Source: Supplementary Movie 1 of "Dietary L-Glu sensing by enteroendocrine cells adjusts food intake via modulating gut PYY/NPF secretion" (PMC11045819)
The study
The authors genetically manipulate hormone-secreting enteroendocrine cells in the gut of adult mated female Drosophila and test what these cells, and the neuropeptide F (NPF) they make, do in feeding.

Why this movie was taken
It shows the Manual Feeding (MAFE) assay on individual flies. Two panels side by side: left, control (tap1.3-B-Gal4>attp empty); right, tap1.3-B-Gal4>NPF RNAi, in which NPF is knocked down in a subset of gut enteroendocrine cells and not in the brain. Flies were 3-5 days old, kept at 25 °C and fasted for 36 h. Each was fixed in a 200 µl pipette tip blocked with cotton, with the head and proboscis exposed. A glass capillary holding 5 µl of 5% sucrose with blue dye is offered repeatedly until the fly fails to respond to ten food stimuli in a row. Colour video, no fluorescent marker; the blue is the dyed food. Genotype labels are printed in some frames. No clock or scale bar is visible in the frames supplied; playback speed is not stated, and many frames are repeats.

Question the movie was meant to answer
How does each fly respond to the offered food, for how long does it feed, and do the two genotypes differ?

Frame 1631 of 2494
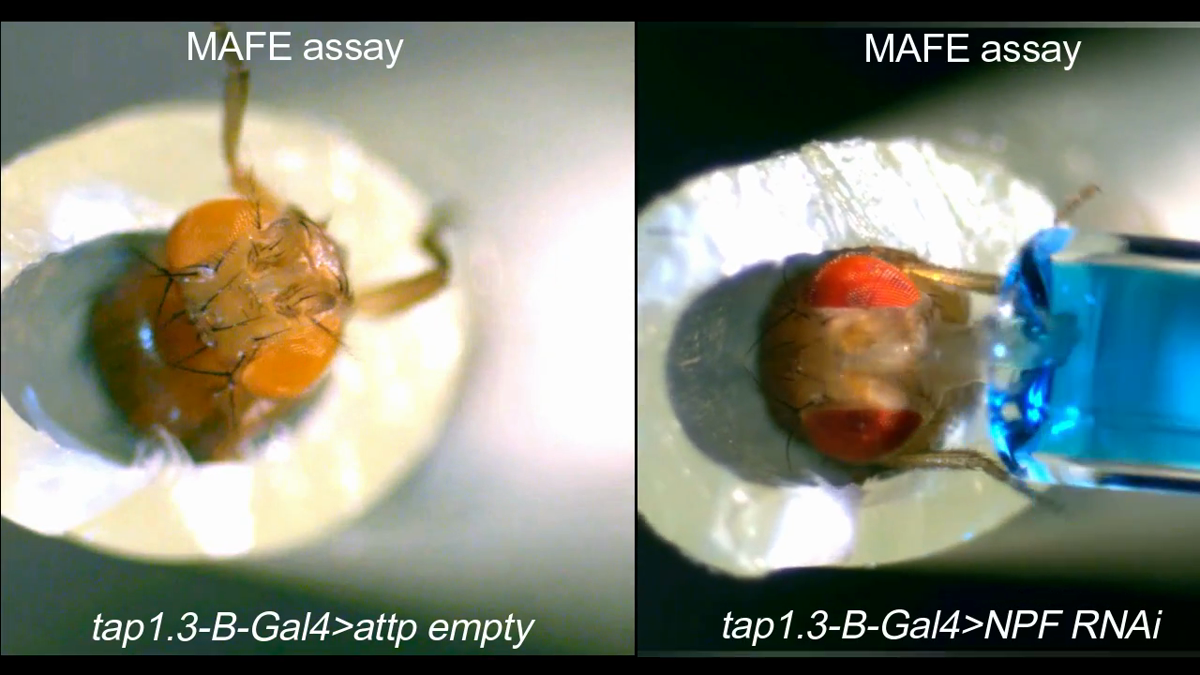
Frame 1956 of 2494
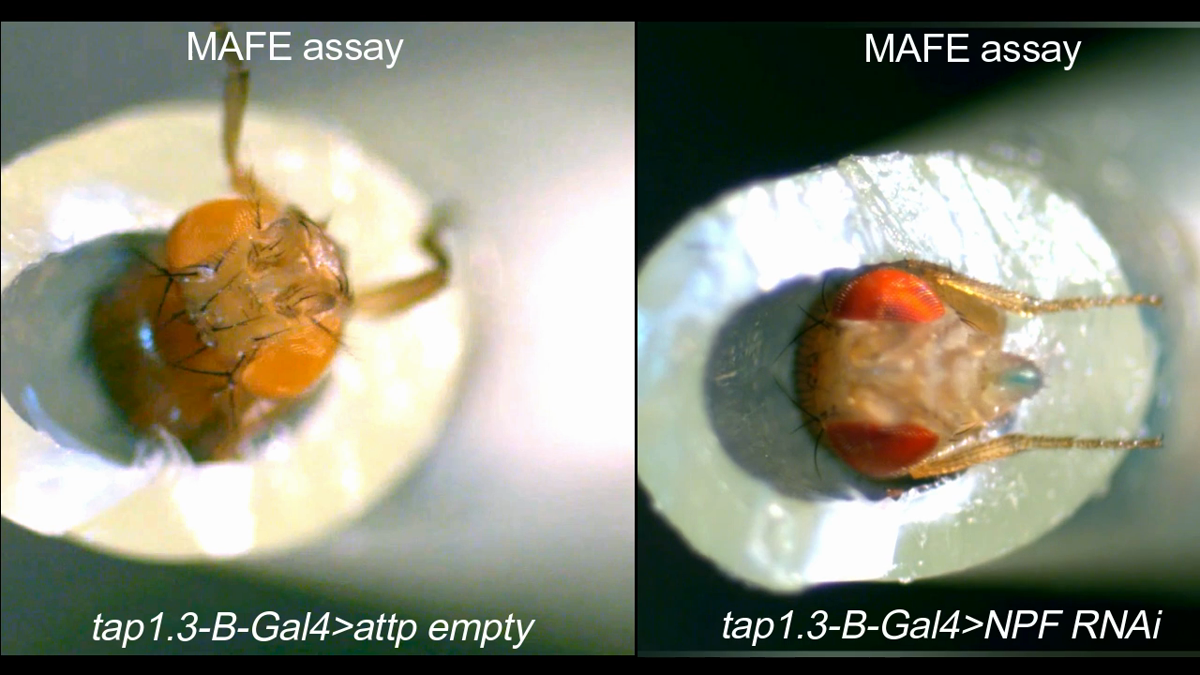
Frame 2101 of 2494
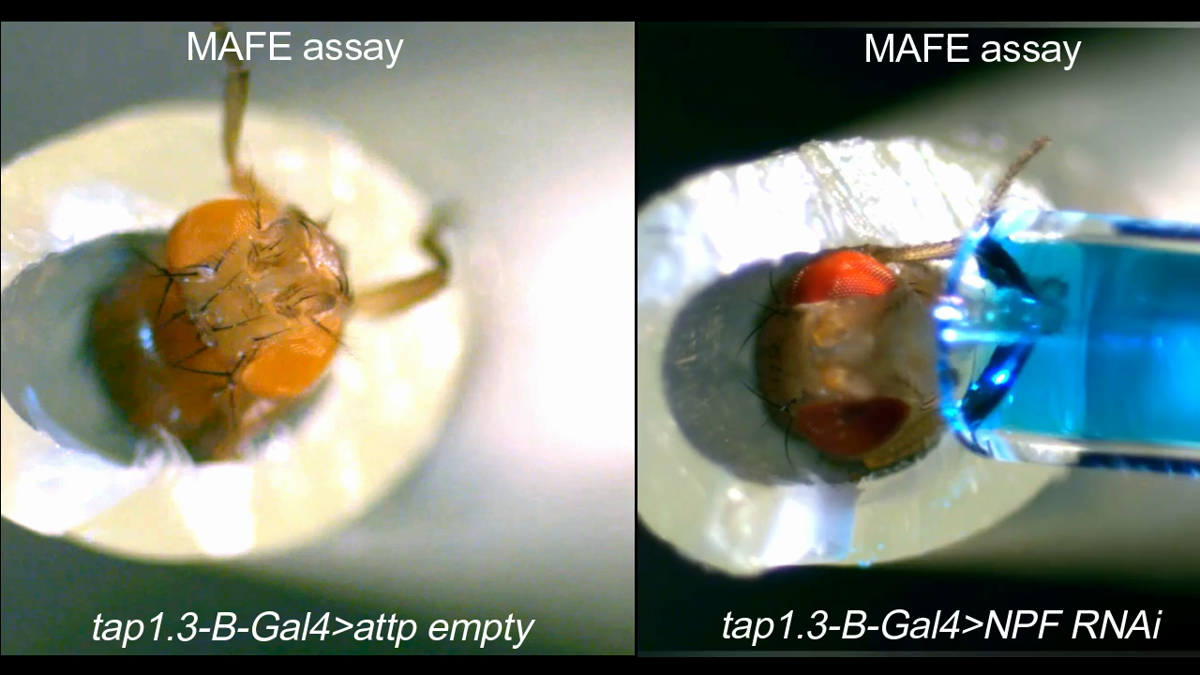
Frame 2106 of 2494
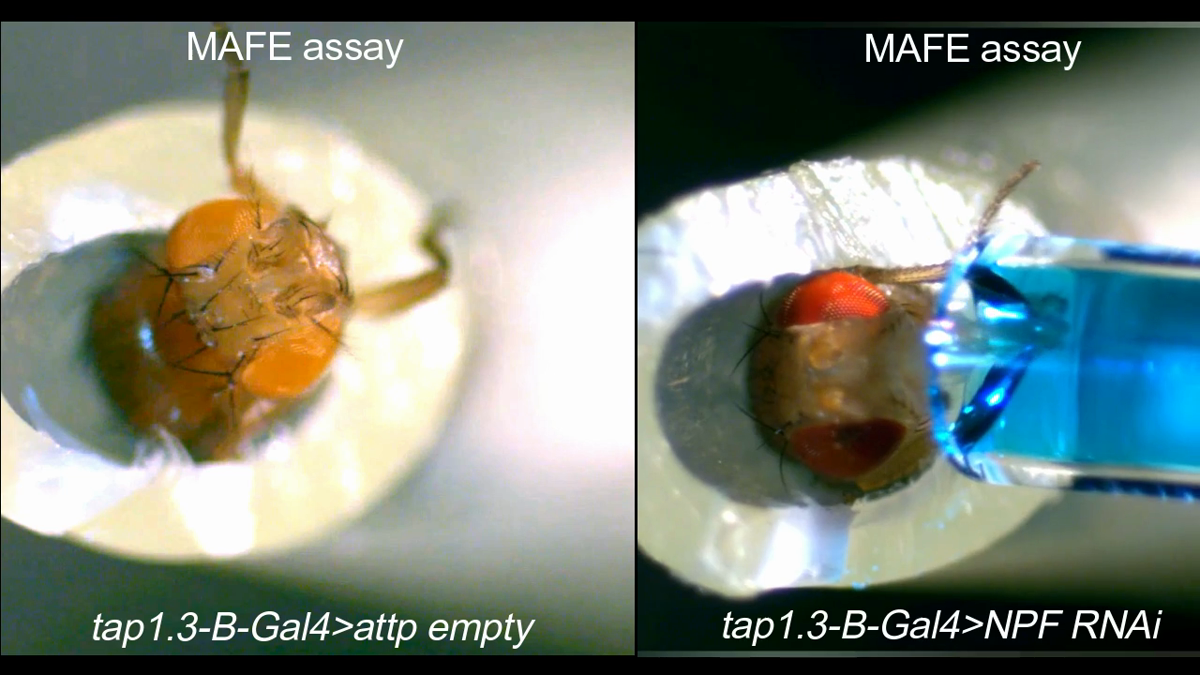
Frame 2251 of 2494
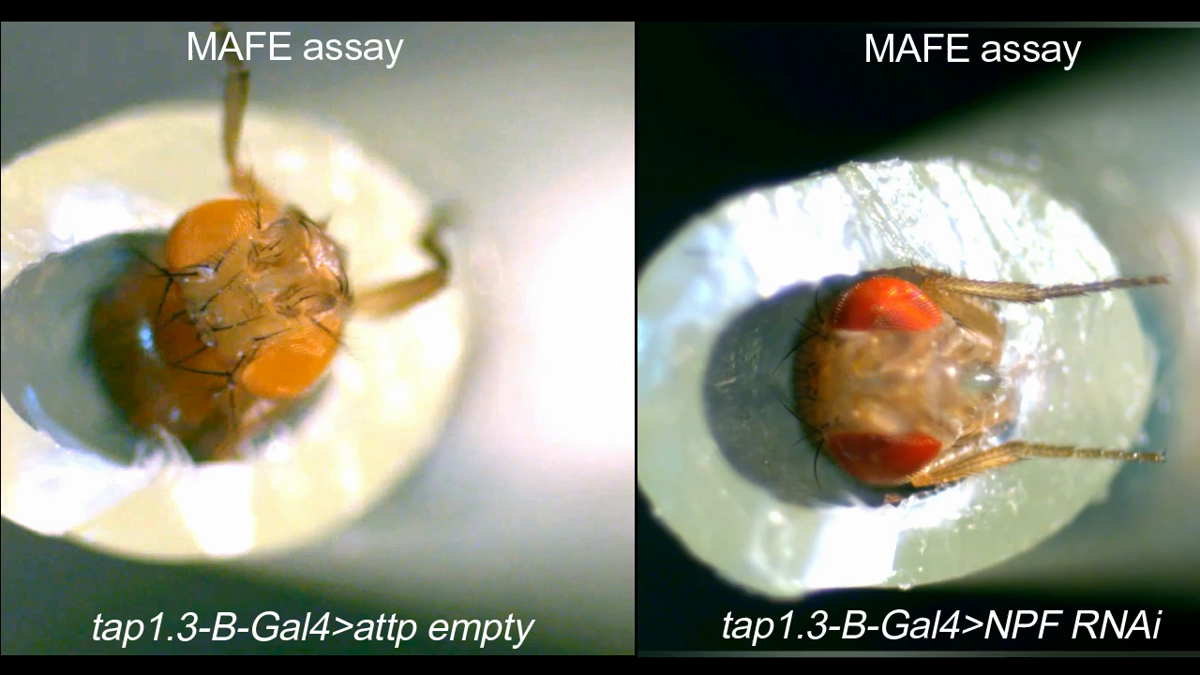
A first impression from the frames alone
Dyed liquid comes back out of the mouth, is held as a drop and disappears again; a second drop forms after the last bout. Seen: a small dyed film at the labellum (frames 1865-1956) becomes a round drop by frame 1993 with no food touching it, and is gone by frame 2058. My earlier notes place its growth at about 1956-1976, its disappearance by about 2026, and a second, larger drop from about 2406 to the end. Established: other flies bubble crop fluid out and back in (PMC5908842). Inference: the crop is overfilled, so prolonged feeding without gut NPF may push the fly to its storage limit. Alternatives are liquid squeezed from between the labellar lobes, or salivary fluid stained by residual dye. The background does not mention regurgitation, and it would complicate intake estimates from residence time or capillary loss.

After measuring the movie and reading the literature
Blue drops emerge from a fed fly's mouth
In one filmed fly lacking a gut appetite hormone, a tiny blue drop appeared at the mouth in two of three pauses with no feeder touching it, and the first drop vanished again, but the movie cannot show where the liquid came from or whether the missing hormone matters.

What the movie cannot test comes first. It shows one knockdown fly, no crop, and no usable control: the control panel is a frozen picture from about frame 1636 to the end, covering both drops, and in its earlier live pauses the tilted head hides the mouth. The source of the liquid and any role of gut NPF are therefore untested.

The drops themselves are real, in two of three capillary-free pauses. After the capillary leaves at about frame 1786, a pale film sits on the labellum. Between frames 1956 and 1976 it becomes a round blue drop, from 42 to 2276 px above threshold, with no capillary in view. The drop persists while the capillary returns without touching it in any kept frame, then shrinks as the proboscis extends and is gone by 2026, with no visible smear. Those last frames are blurred, so swallowing is likely but not proven. After the third bout a second drop grows in steps from frame 2406 and is still out at the end. The first pause, 1361-1506, has no drop.

The most likely reading, at about 70%, is regurgitation of swallowed food. Gradual growth long after contact argues against a deposit by the capillary. Crop and pharynx cannot be told apart: with an assumed head width the drops hold about 2-6 nl, near one swallowing stroke as estimated from published intake, feeding time and pump rate. Liquid squeezed from the labellar lobes remains possible. Two of my measurements are weaker than they first looked. The film lies mostly below the detection threshold, so the size ratio of drop to film is not meaningful. The first drop is also paler than the second in red light, so dilution by saliva is not excluded for it.

The suggested effect on intake estimates looks small: each of the two drops is under 1% of the mean intake in Fig. 2j.

I found no mention of drops in the source text, Fig. 2 or the supplement text; supplementary figure images were not viewed. The behaviour is known in flies. Blowflies bubble crop fluid out and in, and D. suzukii regurgitates dyed sugar meals, rarely on sucrose alone. What is left as new is a filmed example in one restrained D. melanogaster. Filming both genotypes side-on after matched volumes, with the dyed crop in view, would settle source and cause.

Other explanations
1. Backflow from the cibarium, no crop involved (about 32%, inside the 70%). For: about 0.9 µl in about 55 s (Fig. 2i,j, different sample sizes) at about 5 pumps/s (a frequency given for mutants) is about 3 nl per stroke, near one drop; rough inference. Against: drop 2 emerges late and stepwise and is larger.
2. Liquid squeezed from labellar lobes and pseudotracheae (about 20%). For: a film and blue labellum precede the drop; labellum similar in size to the drop. Against: film looks static for more than 170 frames before each drop; the drops are rounder and bigger than the film. My earlier 40-50-fold argument is withdrawn (threshold effect). Labellar blueing during drop 2 was judged by eye and fits either source.
3. Saliva carrying residual dye (about 7%). For: drop 1 is paler than drop 2 and its red absorbance falls from 0.078 (1976) to 0.062-0.065 (2006-2011). Against: green absorbance per px is 0.007-0.014 in drops against 0.001-0.004 in the capillary, but lensing and uncalibrated light make this weak, and capillary red is clipped at 0, so red cannot be compared.
4. Capillary deposit or reflection (about 3%). Against: no capillary in view at growth; own highlight and round shape. A touch shorter than 5 frames is not strictly excluded.
5. Pressure from being wedged in the tip: possible contributor to any internal source (about 20%), untestable here.
6. Drop 1 wicked away or fallen rather than swallowed (about 15%). Against: no blue on leg or tip at 2026-2031; 2026 is motion-blurred.

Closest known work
PMC6410098 (opened), nearest by genus: D. suzukii leaves dyed regurgitated droplets after 50% sucrose, under 0.5 per fly per day, above 10 with polyols. Same: a Drosophila regurgitating a sugar meal. Differs: deposited drops counted, not filmed out and in; no gut hormone.
PMC5908842 (opened), nearest by behaviour: blowflies move a drop of crop fluid out and back in repeatedly, citing earlier post-feeding bubbling work. Differs: species, free repeated cycles; here one full cycle and one unfinished in a restrained D. melanogaster.
PMC7920550 (opened): silencing Piezo neurons gives overeating and enlarged crop; passages found do not mention regurgitation.
PMC4687088 (opened): original MAFE assay; keyword read found no droplets.
PMC11616994 (opened): cibarial pumping; no regurgitation found by keyword.
PMC4244122 (abstract only): orchid bees regurgitate crop droplets.
Left as new: only a filmed example in one restrained D. melanogaster during MAFE.

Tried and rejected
An ROI anchored to red eye pixels jumped and was replaced by a fixed ROI. Fold-change over film withdrawn: baseline blobs often off the labellum and the film below threshold. Absorbance as proof against dilution withdrawn: red clipped in the capillary, drop 1 paler than drop 2, lensing. Frames 1981-1986 discarded. Genotype comparison rejected: frozen control and hidden mouth. No rates in seconds: playback speed unknown. Nine literature searches gave no direct D. melanogaster report; weak evidence of absence. Other movies cannot test it.

